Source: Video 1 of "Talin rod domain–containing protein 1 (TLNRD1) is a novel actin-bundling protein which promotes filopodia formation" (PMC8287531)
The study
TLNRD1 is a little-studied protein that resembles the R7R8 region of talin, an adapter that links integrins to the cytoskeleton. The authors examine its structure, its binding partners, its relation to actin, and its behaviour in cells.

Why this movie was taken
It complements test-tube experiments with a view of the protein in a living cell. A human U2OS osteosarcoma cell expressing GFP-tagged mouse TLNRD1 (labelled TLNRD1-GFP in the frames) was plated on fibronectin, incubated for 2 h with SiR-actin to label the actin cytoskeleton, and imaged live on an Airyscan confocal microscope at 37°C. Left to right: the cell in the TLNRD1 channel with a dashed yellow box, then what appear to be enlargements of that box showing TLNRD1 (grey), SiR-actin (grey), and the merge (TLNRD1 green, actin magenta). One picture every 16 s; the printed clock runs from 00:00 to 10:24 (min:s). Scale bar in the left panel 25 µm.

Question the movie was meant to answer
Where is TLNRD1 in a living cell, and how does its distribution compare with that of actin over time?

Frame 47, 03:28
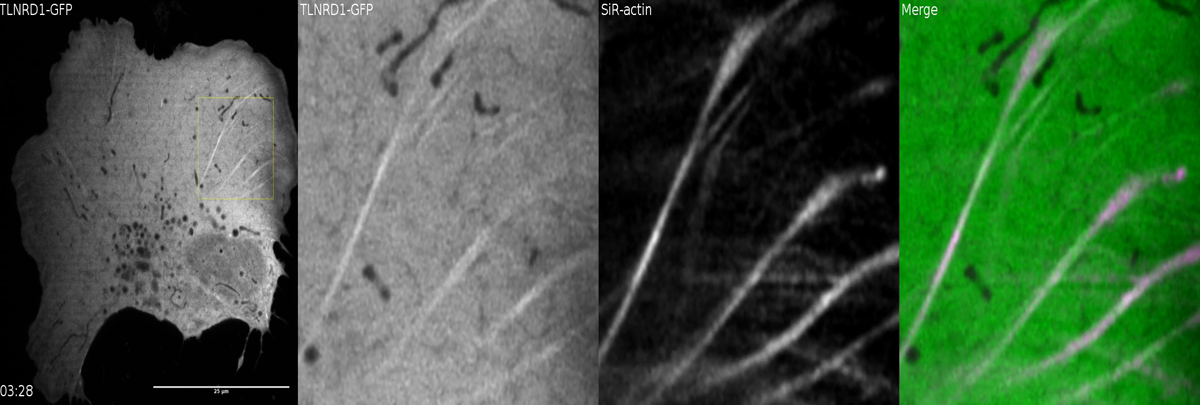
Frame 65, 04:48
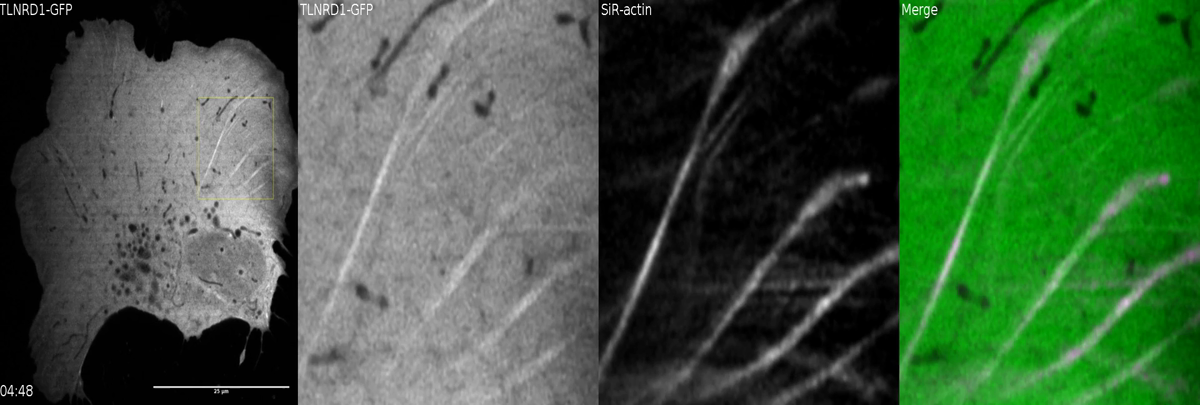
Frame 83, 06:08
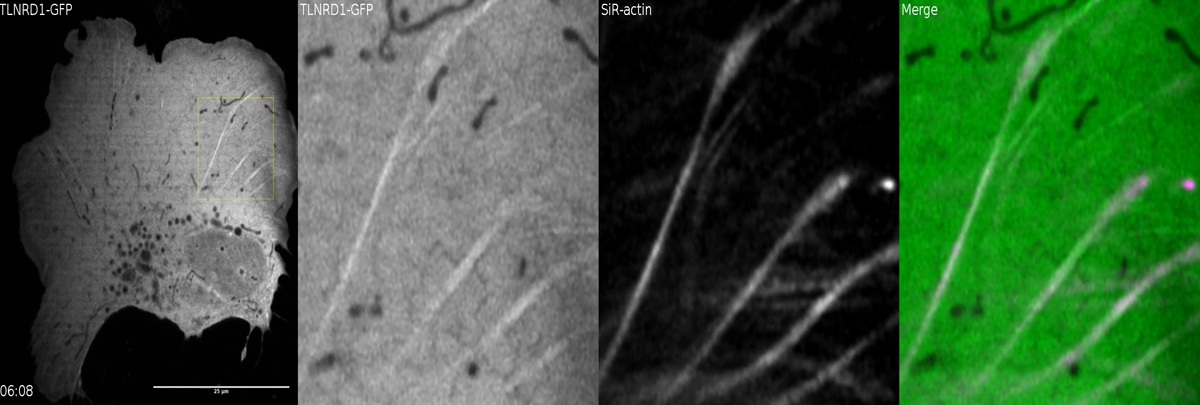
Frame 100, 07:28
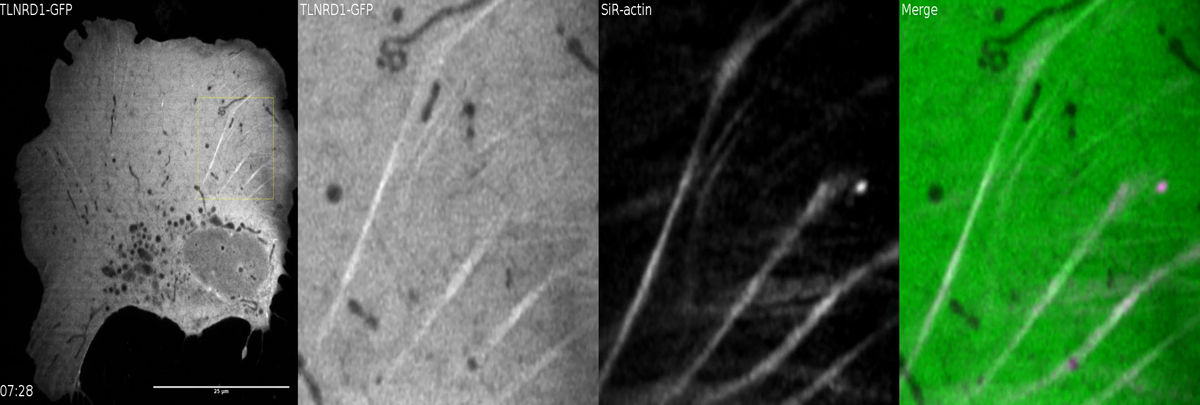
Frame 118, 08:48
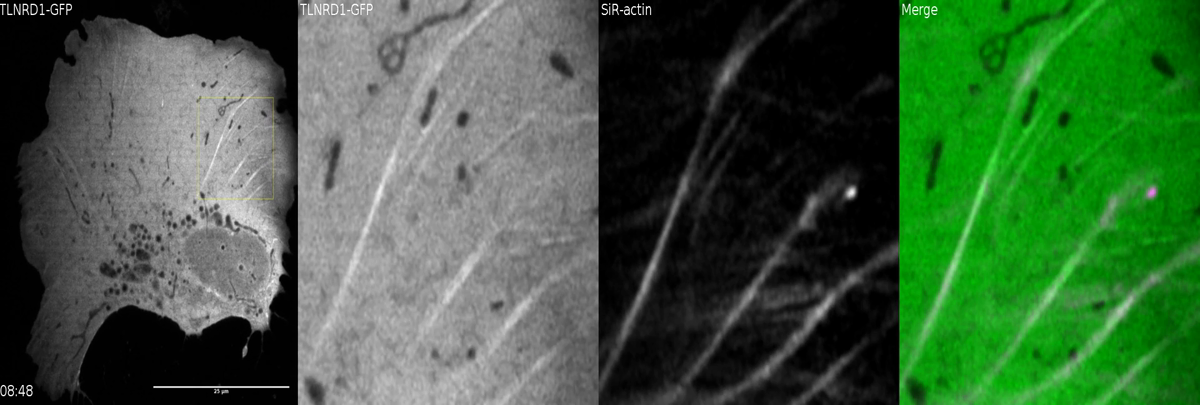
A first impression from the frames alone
TLNRD1 line appears to leave the stress fibre at the crossing-strand junction and bypass the actin-rich flare. Seen: the TLNRD1 line on the middle fibre is clear on the inner shaft and weakens near the junction with fine crossing strands. From about 02:40 a faint TLNRD1 line turns onto those strands, where SiR-actin is weak, while the much more actin-rich flare and kinked end carry little. The TLNRD1-to-actin order is therefore reversed between neighbouring structures. Inference: TLNRD1 may prefer the arc-type, possibly myosin- or tropomyosin-containing network and the shaft inward of its junction, over newly assembled or adhesion-proximal actin. In U2OS cells arcs and dorsal fibres differ in composition, so this would be a subtype preference and not general actin decoration. A step in cell thickness or a membrane fold at the same place could imitate the faint line.

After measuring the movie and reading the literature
TLNRD1 is scarce at one stress fibre's tip
In one cell, the actin-bundling protein TLNRD1 was far scarcer at the actin-rich outer end of one stress fibre than on its shaft, mildly scarcer on a second and not clearly so on a third, and the reported branch onto visible crossing actin strands was not seen.

What cannot be decided comes first. There is one cell, one movie and no soluble, adhesion, myosin or tropomyosin marker, so the cause of any uneven TLNRD1 loading is untested, and the proposed arc preference has evidence against it.

A stress fibre is not uniform: in U2OS cells dorsal fibres start at an adhesion where actin is assembled, and join arcs that carry myosin and tropomyosins. The first reader saw TLNRD1 leave a fibre near its outer end and follow thin strands.

The first half holds for that fibre. In 40 of 40 distinct pictures the middle fibre's flare has less TLNRD1, and a lower TLNRD1-to-actin ratio, than its shaft, with medians 0.07 and 0.59. TLNRD1 itself falls 2.3- to 5.2-fold while actin about doubles, with almost the same cytosol level beside both parts. Bleaching and saturation do not produce this. But it is one fibre of three. The third fibre shows a mild drop (0.38 to 0.28, 26 of 27 pictures). The top fibre gives opposite answers depending on which side supplies the background, 22 of 27 lower or 1 of 27 lower, and TLNRD1 runs along its flare's core. The inner end of the middle fibre is poorer too.

The second half needs correcting. Faint TLNRD1 lines with little actin exist right of the flare; 7 of 9 measurements pass a strict 99th-percentile null. They are there from the start, not from 02:40. They are not the visible actin crossing strands, which lie further inward and have no TLNRD1 ridge in any of three early windows, though a weak one later. Continuity with the shaft fails in two of three windows. Since the most arc-like strands lack TLNRD1 early on, the arc preference is not supported.

The faint lines may be thin decorated bundles, because weak actin ridges accompany one of them in six of six windows, or folds near the thinning edge. In Fig. 5F even GFP alone overlaps thick edge actin in the merge, a reminder that overlap is not binding. SiR-actin is itself biased.

The paper says only that TLNRD1 decorates stress fibres. Fig. 4G, a still of this movie, shows the magenta outer ends without comment; Fig. S3B shows TLNRD1 departing from actin abundance in filopodia. Uneven loading of U2OS fibre types is known for other proteins, and subset preference for talins and CH domains. What remains new is small: an uneven TLNRD1 profile along one stress fibre in one cell.

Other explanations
1. Cell thickness, folds or cytosol between organelles making the faint lines (about 40% for the lines). FOR: thinning edge; largely cytosolic protein; streaks continue toward the edge in the left panel; no volume marker. In Fig. 5F the GFP-only cell also looks cyan over thick peripheral actin bundles, so overlap with thick bundles in a merge does not by itself show binding (that panel is fixed and unquantified). AGAINST: weak SiR ridges on line B in 6 of 6 windows. For the shaft/flare difference about 10%: equal background argues against it.

2. SiR-actin bias (about 25%). FOR: the dye does not report all actin equally. AGAINST: TLNRD1 itself falls on the flare, whatever the dye does.

3. Focus or height (about 15-20%). FOR: single plane; dorsal fibres rise from the adhesion. AGAINST: the flare is bright in actin and the local cytosol signal is equal. Untested.

4. Dense adhesion actin excluding cytosolic GFP and cancelling bound signal (about 10%). FOR: large cytosolic pool. AGAINST: needs near-cancellation and is not seen on the top flare.

5. Bleaching, saturation, registration: rejected for the contrast. SiR panel mean falls 50.5 to 17.6 with TLNRD1 133-147, but contrasts are within pictures; saturation is 13-21% of flare pixels early and 0 later with the contrast kept; top-shaft peaks agree within about 1 pixel.

Rivals overlap and do not sum to one.

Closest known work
Nearest: PMC8287531 (opened, source): same protein and cell; stress-fibre decoration, and TLNRD1 departing from F-actin abundance in filopodia (Fig. S3B). Left as new: an uneven profile along one stress fibre, in one cell.

PMC11252447 (opened, passages): TLNRD1 on endothelial stress fibres, changed by CCM2-site mutants (2E none on fibres, 2T slightly more); no shaft/tip comparison in passages read.

PMC6281606 (opened): U2OS; palladin and VASP enriched in dorsal fibres, myosin II and some tropomyosins only in arcs and ventral fibres, calponin-3 in all. Same kind of difference, other proteins.

PMC4714978 (opened): U2OS fibre types; several tropomyosins at dorsal-fibre adhesions, so adhesion-end actin is mixed.

PMC6449030 (opened): Dictyostelium talins bind different actin subsets, talin A on stretched filaments; different domain and organism.

PMC7688639 (opened): tandem CH domains biased by filament conformation; different domain.

PMC10976963 (opened): actin probes including SiR-actin show structure bias; supports the dye rival.

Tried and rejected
Repeated frames removed (40 distinct pictures) and drift registered on actin. Narrow-core flare measure first suggested loss on the top fibre in early pictures; 19-pixel integration and one-sided backgrounds do not support it. The ratio drop is 4.5- to 11-fold by window, not more. The first random-line null (99th percentile 5.4-6.1) did not allow for hand-picking of lines; the stricter one is higher and two of nine measurements fail its 99th percentile (it may include other real lines). Fixed straight strip missed the shaft in pictures 8-14, so peak-centred values are used. A global channel cross-correlation was cut off in the output and is not used. Segment positions were drawn by hand.

